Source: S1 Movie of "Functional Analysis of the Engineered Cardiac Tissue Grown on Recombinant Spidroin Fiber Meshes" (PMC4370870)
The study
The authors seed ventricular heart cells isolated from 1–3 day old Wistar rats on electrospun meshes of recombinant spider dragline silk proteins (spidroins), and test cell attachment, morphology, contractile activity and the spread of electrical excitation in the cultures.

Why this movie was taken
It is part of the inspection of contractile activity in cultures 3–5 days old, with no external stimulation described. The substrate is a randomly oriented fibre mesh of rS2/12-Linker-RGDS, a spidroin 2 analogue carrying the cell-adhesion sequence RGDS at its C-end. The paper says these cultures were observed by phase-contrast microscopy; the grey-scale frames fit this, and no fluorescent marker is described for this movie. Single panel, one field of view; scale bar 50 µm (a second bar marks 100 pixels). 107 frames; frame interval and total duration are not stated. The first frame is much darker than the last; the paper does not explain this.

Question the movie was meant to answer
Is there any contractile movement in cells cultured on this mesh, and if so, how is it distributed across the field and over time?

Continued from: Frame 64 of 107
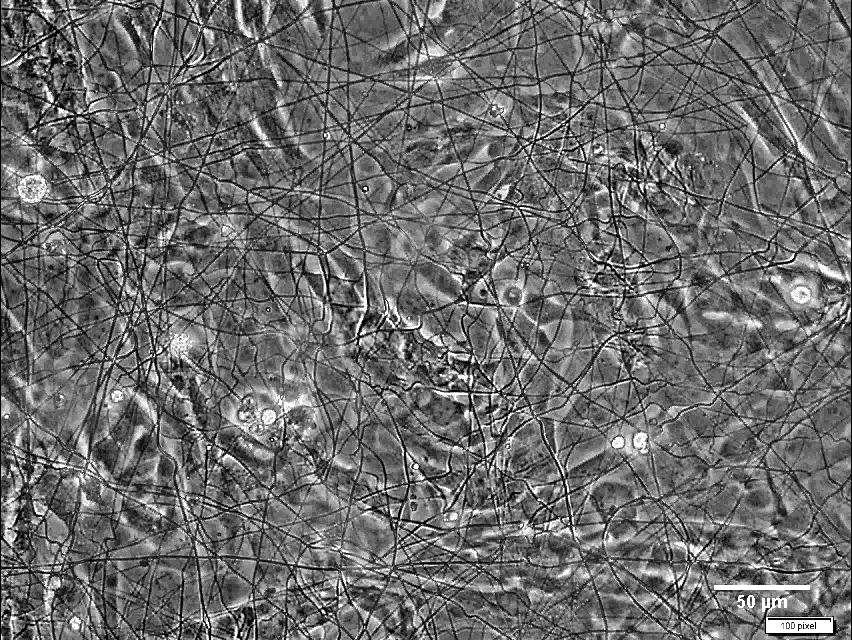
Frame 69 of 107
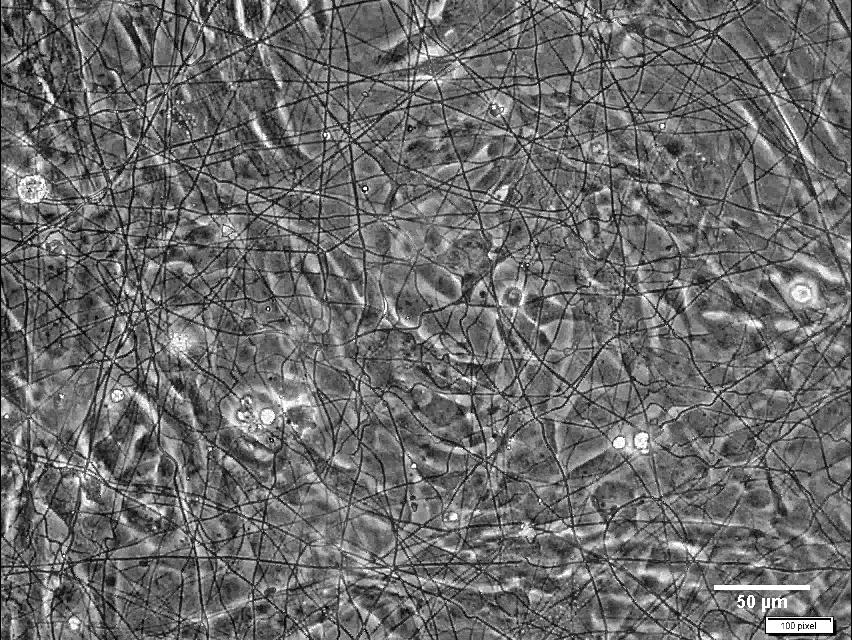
The culture completes its second relaxation and returns to rest. Most of the remaining tension goes between frames 64 and 66: the patch right of centre smooths, the bent silk fibres along the upper central patch lose their bright double edges, and residual coarse texture fades in the upper-left and lower-left cells. Changes after that are slight, and the layer looks settled from about frame 67 to 69. The paired rounded cells stay fixed and sharp.

From onset to near rest, this contraction takes roughly eight to nine frames, close to the first. A similar duration with the same fast-then-tapering release fits a reproducible cycle of calcium release and removal in the myocytes, with elastic recoil of silk and neighbours probably contributing. The mesh regains its resting layout, so cell–fibre attachments have withstood a second pull.

A small bright spot persists in the lower-right band at rest, so part of what I called its convergence point may be permanent structure that contraction merely accentuates.

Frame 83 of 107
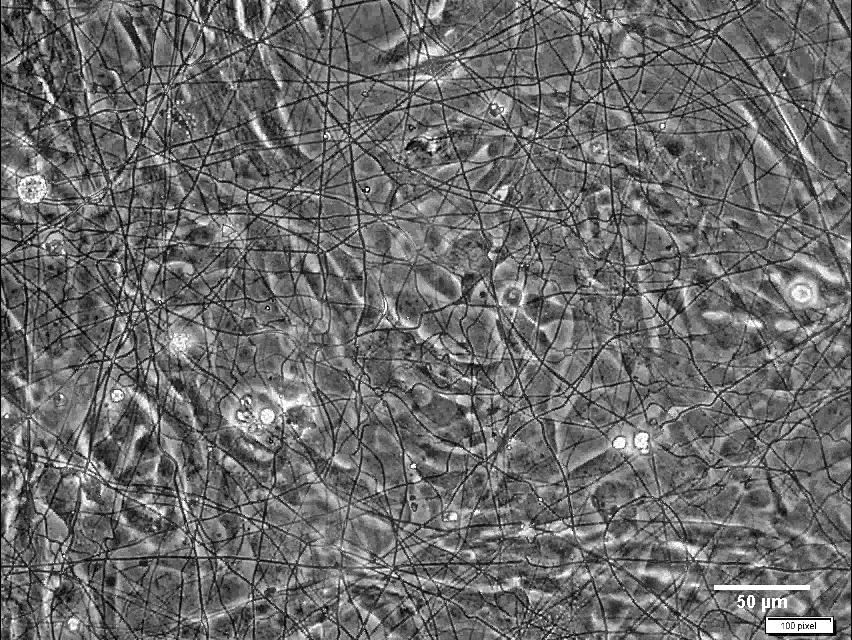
Local twitches fill the pause after the second beat while the layer as a whole stays at rest. The right part of the lower-right band twitches at about frames 72–74, and the elongated cell in the upper left coarsens at frames 78–81. One cell of the small group above the centre follows, starting at frame 82: by frame 83 its texture breaks into strong dark and bright folds, as expected if it shortens and thickens. The central patch, the patch right of centre and the fibres across the flattened cells hold their resting layout, and the paired rounded cells stay sharp, so focus hasn't changed.

These sites have each twitched before and in much the same form, so they are probably fixed spots of local activity rather than random events. The cells may have their own automaticity, or reload their calcium stores enough to release spontaneously, without supplying enough current to excite their neighbours. They also join the shared beats, so they aren't fully isolated. The present twitch could still prove to be the leading edge of a wider contraction.

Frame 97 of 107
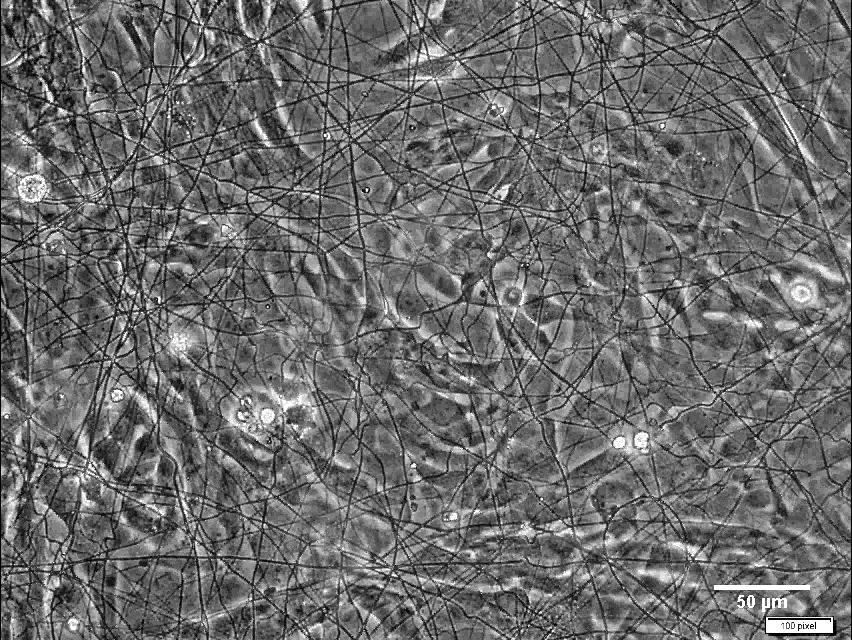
The culture begins a third shared contraction at frame 97, after more local twitches. The cell above the centre had relaxed by frame 86 without recruiting the layer, so it was not the leading edge of a wider beat; its neighbour in the same group then twitches at frames 87–89. At frames 88–92 the left part of the lower-right band contracts alone, to about half its strength in a shared beat: its fibres bend and brighten, and the disturbance spreads toward the central patch, which stays at rest. The convergence point in the right part of the band hardly changes. This part of the band therefore generates force itself.

At frame 97, cells in the upper left and along the left side coarsen and change outline, and the central patch starts to alter, while the band lags again. Shared onsets are now about 37 and 39 frames apart, suggesting a roughly regular trigger. Local twitches precede these beats by varying lags and start at sites that don't lead them, which argues against pacing by any of these sites. Weak coupling or too small a source probably confines them.

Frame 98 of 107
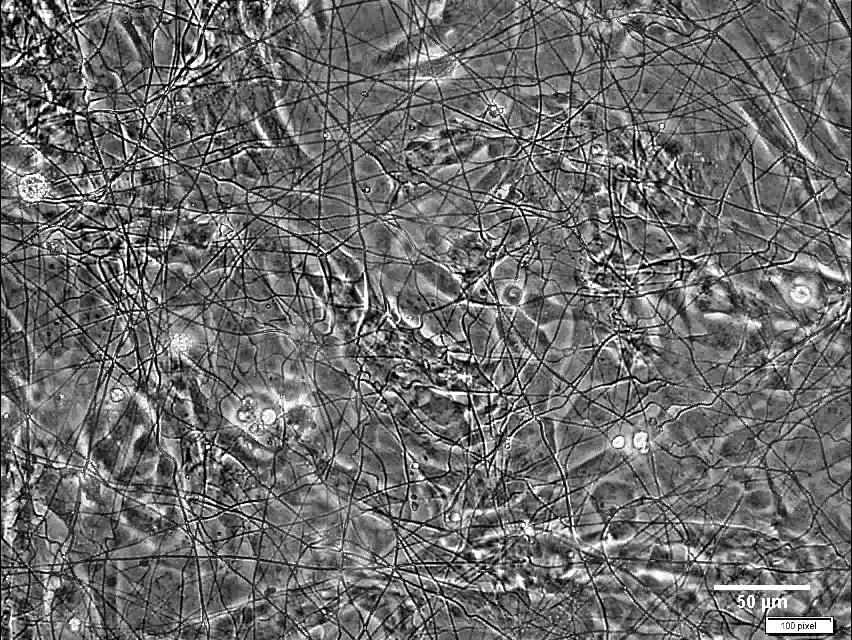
The third contraction becomes fully shared, recruiting the network that took part in both earlier beats. Between frames 97 and 98, the central patch, the patch right of centre, and the small group above the centre coarsen abruptly, while slack silk fibres bend and gain bright edges. The upper-left and left cells shorten harder. The paired rounded cells and flattened cells beside them stay within about half a micrometre of their places, so this is local force rather than drift.

The lower-right band joins about eight frames after its solitary twitch, so its myocytes had recovered enough excitability and releasable calcium to contract again. Its local firing therefore didn't block the shared trigger.

As in both earlier beats, left-hand cells visibly lead and the band comes last, so the order of recruitment is a stable property of this layer. Excitation probably enters from the left, or those cells simply develop visible force sooner; the unknown frame interval prevents a choice. Repeated recruitment supports electrical coupling between patches, with mechanical pull through the silk adding to the movement.

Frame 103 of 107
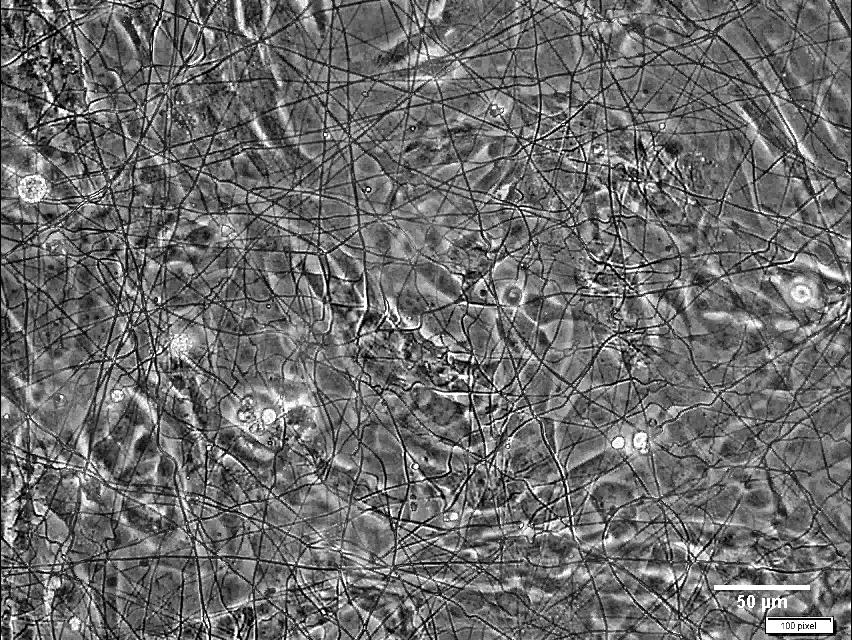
The third contraction runs to its peak and then releases in its slowest areas, so the layer has nearly completed another shared beat. From frame 98 to about 100 the lower-right band keeps shortening: its fibres draw together and the convergence point sharpens. The left-hand cells and the small group above the centre begin easing by frames 101–102. The largest release comes between frames 102 and 103, when the central patch, the patch right of centre and the band all smooth markedly, while the paired rounded cells stay fixed and sharp.

The central patch again lets go about five frames after its onset, as in both earlier beats. The band's solitary twitch beforehand did not visibly change this course. Such repeatability fits a stereotyped calcium transient, with SERCA probably dominating its decline, though calcium isn't measured. Some tension probably remains, since fibres along the upper central patch are still bright and bent; the surviving convergence point may be partly resting structure.

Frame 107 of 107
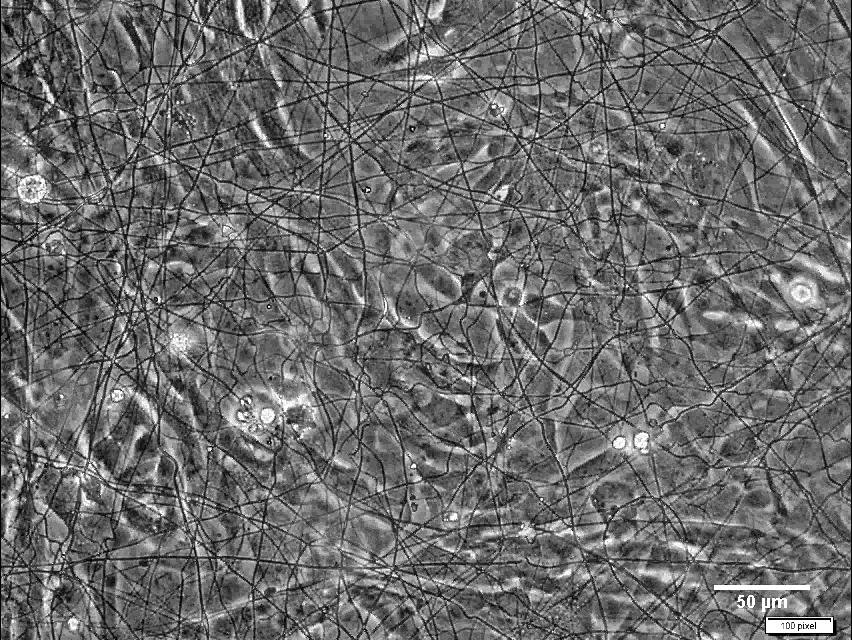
The culture finishes its third shared contraction and returns to rest. Most of the remaining tension goes between frames 103 and 105: the central patch and the patch right of centre smooth, most bent fibres lose their bright double edges, and the lower-right band softens. The paired rounded cells are sharp and back in place, and little changes after that. A few curved, bright fibre edges persist along the upper central patch, so my frame 103 reading of them as tension was only partly right; some are resting structure.

This beat again lasts roughly eight to nine frames, about five of them above half strength, fitting a reproducible calcium transient and elastic recovery, without visible detachment from the silk. Across the movie, three shared beats recruit the same patches in the same order, upper left first and lower-right band last, while single cells and parts of the band also twitch alone between them. The layer therefore beats spontaneously and patchily, probably through coupled myocytes among weakly contracting or non-muscle cells. Three beats suggest a fairly regular rhythm but cannot establish a rate or pacemaker site.

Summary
Neonatal rat ventricular cells form a nearly continuous layer attached to a compliant, partly slack silk mesh, and groups of them contract spontaneously. Three shared contractions begin at frames 21, 58 and 97, each lasting roughly eight to nine frames, about five of them above half strength. Upper-left and left-hand cells lead every time; the centre and the cells right of it follow, and the lower-right band comes last, all within about one frame. Release is uneven and follows its own repeated pattern, so each patch seems to have stable mechanics. Between beats the layer is not silent: an elongated upper-left cell, two adjacent cells above the centre, and the left and right parts of the band each twitch alone, typically for three to five frames, and none of these spreads to the layer. By frame 107 cells and fibres have regained their resting layout. Coupled myocytes probably share a trigger, with calcium release and removal driving each cycle; neither calcium nor voltage was recorded.

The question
Yes, the cells contract, and the movie shows this clearly. Frame 23 against the resting frames 69 and 107 shows coarsened cells and bent fibres, while the paired rounded cells stay sharp and move less than 1 µm, which argues against drift or refocusing. The distribution is answered well: the same patches take part in all three shared beats (frames 21–30, 58–67, 97–106) in the same order, separated by areas that barely deform, and local twitches occur between beats (for example at frames 7, 10, 41, 48, 73, 83 and 90). Passive pulling through the silk blurs the edges of the active patches. Timing is known only in frames: onsets lie about 37 and 39 frames apart, so the rhythm looks fairly regular, but rate, conduction speed and pacemaker site remain unanswered.

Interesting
1. Single cells and parts of the band twitch alone between beats, yet join every shared beat. In the band one twitch crosses about 70 µm in two to three frames, far slower than the shared beat. That resembles spontaneous calcium waves, which in adult rat ventricular cells run at about 130–150 µm/s under adrenergic stimulation (PMC4838269), but weakly coupled neighbours firing in turn would look similar. I am sure of the twitches, not of the cause. Calcium and voltage imaging together would separate the two; ryanodine should stop store-driven waves.

2. Left-hand cells lead and the band lags in all three beats. This could reflect a conduction path entering from the left or slower force development. The order is firm, the size of the lag is not, because it is shorter than a frame. At the 19 cm/s measured in other neonatal rat monolayers (PMC5431527) the field would be crossed in about 2 ms. Fast voltage mapping alongside motion tracking would separate the two, and cutting bridging fibres would test mechanical pull.

3. Flattened areas between active patches barely deform during shared beats. They may be fibroblasts or weak myocytes. In mixed neonatal rat cultures, myocytes form branching networks that conduct through layers rich in non-conducting cells (PMC6438583), which would fit patches that beat together here. The stillness is clear; cell identity is a guess. Staining for α-actinin and vimentin after filming, with voltage imaging, would show which cells carry excitation.

